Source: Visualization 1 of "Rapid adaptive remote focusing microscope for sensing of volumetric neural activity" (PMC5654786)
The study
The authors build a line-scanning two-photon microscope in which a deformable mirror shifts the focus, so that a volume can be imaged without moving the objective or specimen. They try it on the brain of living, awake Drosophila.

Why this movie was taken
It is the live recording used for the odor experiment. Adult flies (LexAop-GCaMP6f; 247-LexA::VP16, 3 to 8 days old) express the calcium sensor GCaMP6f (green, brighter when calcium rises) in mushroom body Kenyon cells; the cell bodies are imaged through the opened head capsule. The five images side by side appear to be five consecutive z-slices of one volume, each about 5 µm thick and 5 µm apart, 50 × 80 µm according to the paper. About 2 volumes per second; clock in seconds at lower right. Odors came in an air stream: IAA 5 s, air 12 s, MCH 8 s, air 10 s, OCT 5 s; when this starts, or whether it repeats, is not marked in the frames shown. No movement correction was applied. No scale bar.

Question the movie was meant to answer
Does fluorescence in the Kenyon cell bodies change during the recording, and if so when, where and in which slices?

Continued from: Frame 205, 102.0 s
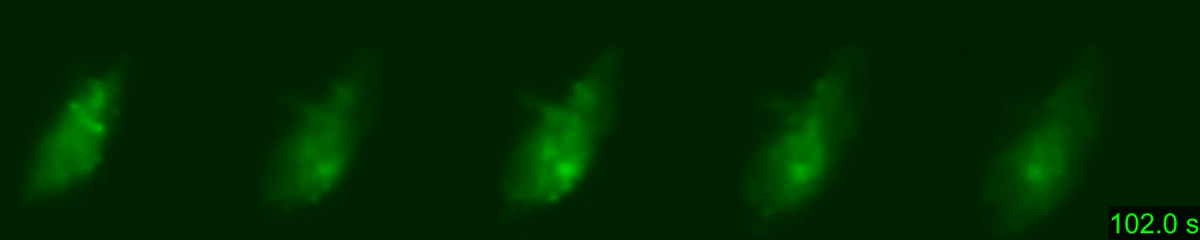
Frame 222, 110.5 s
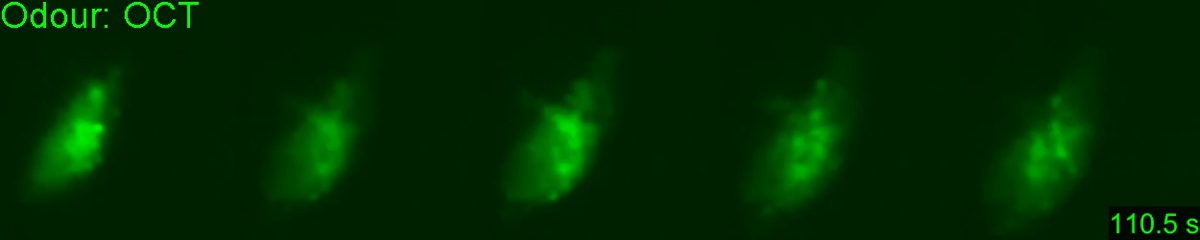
The Kenyon cells clear most of the calcium left from MCH, then answer the second OCT pulse. In the third slice, GCaMP6f loses the lingering patches by 105.0 s, leaving a smooth glow and the deep focus through 107.5 s. In the first slice the thin bar dims but can still be seen at 108.5 s, about 7 s after the MCH label ended, while its edge spot stays bright. Slow calcium clearance in the bar would fit, but this slice has also drifted since the start of the recording, so a lasting focus change could help keep both in view.

At 109.0 s, with OCT labelled, calcium rises in the first and fifth slices, but the fourth changes little and the third gains mainly the flank spot that has led at every earlier onset. This volume may catch the response earlier than at the first OCT onset, when the fourth had already risen.

By 110.5 s all five slices respond. The third again shows a band along one flank, from near the side projection to the deep focus, with the opposite side dim and the lower-edge spot in place. OCT therefore probably re-recruits many of the same cells, and not the MCH ring seen just before. This suggests that odor identity shapes the pattern more than recent activity does, although the band closely resembles part of IAA's pattern and single somata remain unmatched.

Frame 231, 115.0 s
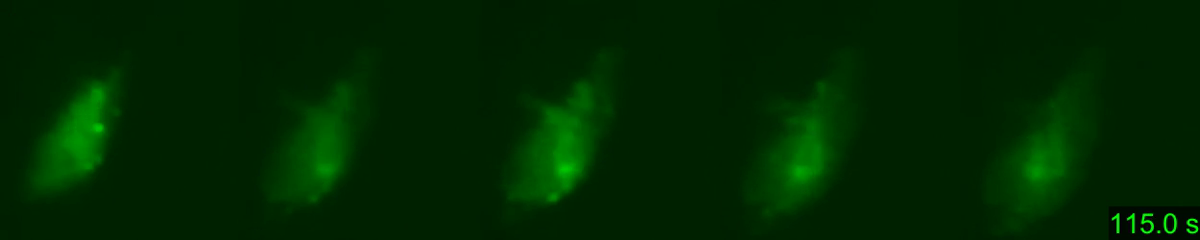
The Kenyon cells hold their second OCT response until about 113.0 s, then lose most of it by 115.0 s as calcium clearance overtakes entry. The response lasts a little over 4 s, close to the first OCT response, and the fall again starts before the label goes off, between 114.0 and 115.0 s. The response therefore repeats in duration as well as in pattern.

GCaMP6f drops by 113.5 s in the first, fourth and fifth slices, whereas the third stays bright until then and dims from 114.0 s. This matches its late onset and again fits a scan offset. Its flank band weakens but is still visible at 115.0 s, so recovery is incomplete.

In the first slice, the core sinks almost to the level of its surroundings. The edge spot stays in place but dims somewhat, so it is probably mostly resting signal, plus a response of its own or blur from neighbours. The fourth and fifth slices lose their grains, and the deep focus stands out again.

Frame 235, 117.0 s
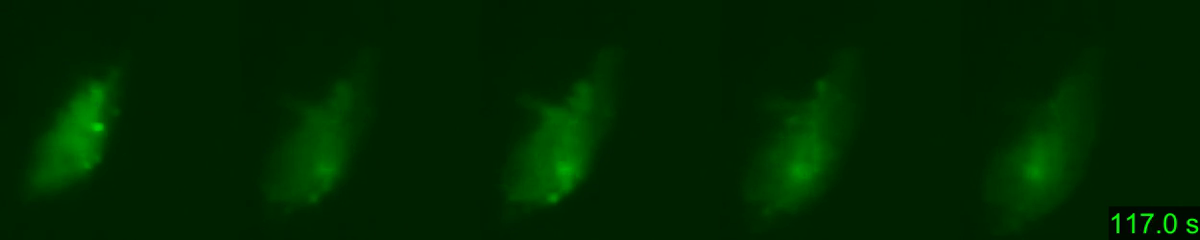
The Kenyon cells are in the slow tail of recovery from OCT: with no odor labelled, the remaining excess calcium drains over about 2 s, after the steeper fall before 115.0 s. In the third slice, GCaMP6f in the flank band sinks toward a smooth glow. A small patch above the deep focus can still be made out at 116.0 s but has blended in by 117.0 s. A patch beside the deep focus in the fifth slice fades over the same time.

The deep focus dims but remains, and the lower-edge spot keeps its place, so sideways movement does not explain the loss. GCaMP6f itself usually decays within a second, so this tail probably reflects slow calcium clearance in the somata, or a little lingering activity. The first OCT response took a similar time to fade here.

In the first slice the core dims further, while the edge spot looks slightly brighter than at 115.0 s. A small focus change could explain that, so its earlier dimming is weak evidence for an OCT response of its own.

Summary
Projection neurons carry odor signals to Kenyon cell dendrites in the calyx. Depolarization and spiking then admit calcium, which GCaMP6f reports in the somata. In this fly the population stayed low for about 20 s, then responded to two rounds of three odors, the second an exact 58 s after the first:
- IAA: from 21.0 s to about 25–26 s, and from 79.0 s to 83.5–85 s.
- MCH: from 35.5 s to 42–43 s, and from 93.5 s to 100.5–102 s.
- OCT: from 51.0 s to 55–57 s, and from 109.0 s to 113–115 s.

Each rise reached all five slices within about a second, held or kept building for seconds while calcium entry matched or outpaced clearance, and then decayed back toward a low glow over several seconds. The fall began before the label went off each time. The longer MCH pulse gave the longest plateau, so odor drive probably sets much of the duration. The cells stayed quiet as a population from about 62 to 78 s, and the second-round responses were about 90–105% of the first. At 117.0 s, recovery from OCT was nearly complete.

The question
Yes: GCaMP6f in the Kenyon cell cluster rises six times, each with an odor label on, in all five slices. The first and fifth lead, the fourth follows, and the third and second come last, up to half a second later (79.0 versus 79.5 s; 93.5 versus 94.0 s). This is probably the scan sequence, with the first displayed slice acquired last: in quiet periods too, shifts of the first slice tend to reach the second one volume later. The rises are patchy, as at 41.0 s, and subside between pulses, as at 117.0 s.

The movie answers when and which slices clearly, but where only partly. The second and third slices look nearly identical, so they are not independent depths. Somata are poorly resolved, and small movements or focus changes alter single spots (83.5 s). Without an odorless control pulse, some contribution from the air stream or valve switching cannot be excluded.

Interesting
1. Each odor's pattern recurs closely in every slice (correlation between repeats about 0.93–0.99). In the third slice MCH gives a ring of patches (41.0, 94.0 s) and OCT a flank band (52.0, 110.5 s). IAA and OCT patterns are much alike (0.8–0.9), and MCH stands apart from both (0.3–0.7). Stable, overlapping cell sets could encode odor identity. I am fairly sure of the recurrence, less of its cellular basis, with one fly, two repeats and a fixed odor order. Test: randomized odors, nuclear GCaMP for separating somata, and motion correction.

2. The first spot to light in the third slice is the same at all six onsets, whichever the odor, and MCH and OCT then lose much of that flank signal within about 2 s. Broadly tuned, quickly adapting cells could do this, or a response to the valve or air. My confidence in the cause is low. Test: odorless valve openings and faster imaging.

3. Some signals outlast their neighbours after MCH: patches in the third slice, and a thin bar in the first that is still faintly visible at 108.5 s. In other flies, Kenyon cell somata keep odor-specific calcium after the odor ends [PMC5960692], and the patches here do resemble the MCH pattern. My confidence is moderate for the patches and low for the bar, because that slice drifts. Test: a calcium-independent marker, plus voltage imaging.

4. The deep focus is bright at rest, yet rises by about half or more with every odor and recovers slowly; it could be bundled neurites pooling many cells. The lower-edge spot barely responds. The first-slice edge spot flickers with movement and brightens as the slice drifts, so it is probably a bright fixed structure near that plane. Test: a co-expressed red reference and sparse single-cell labelling.

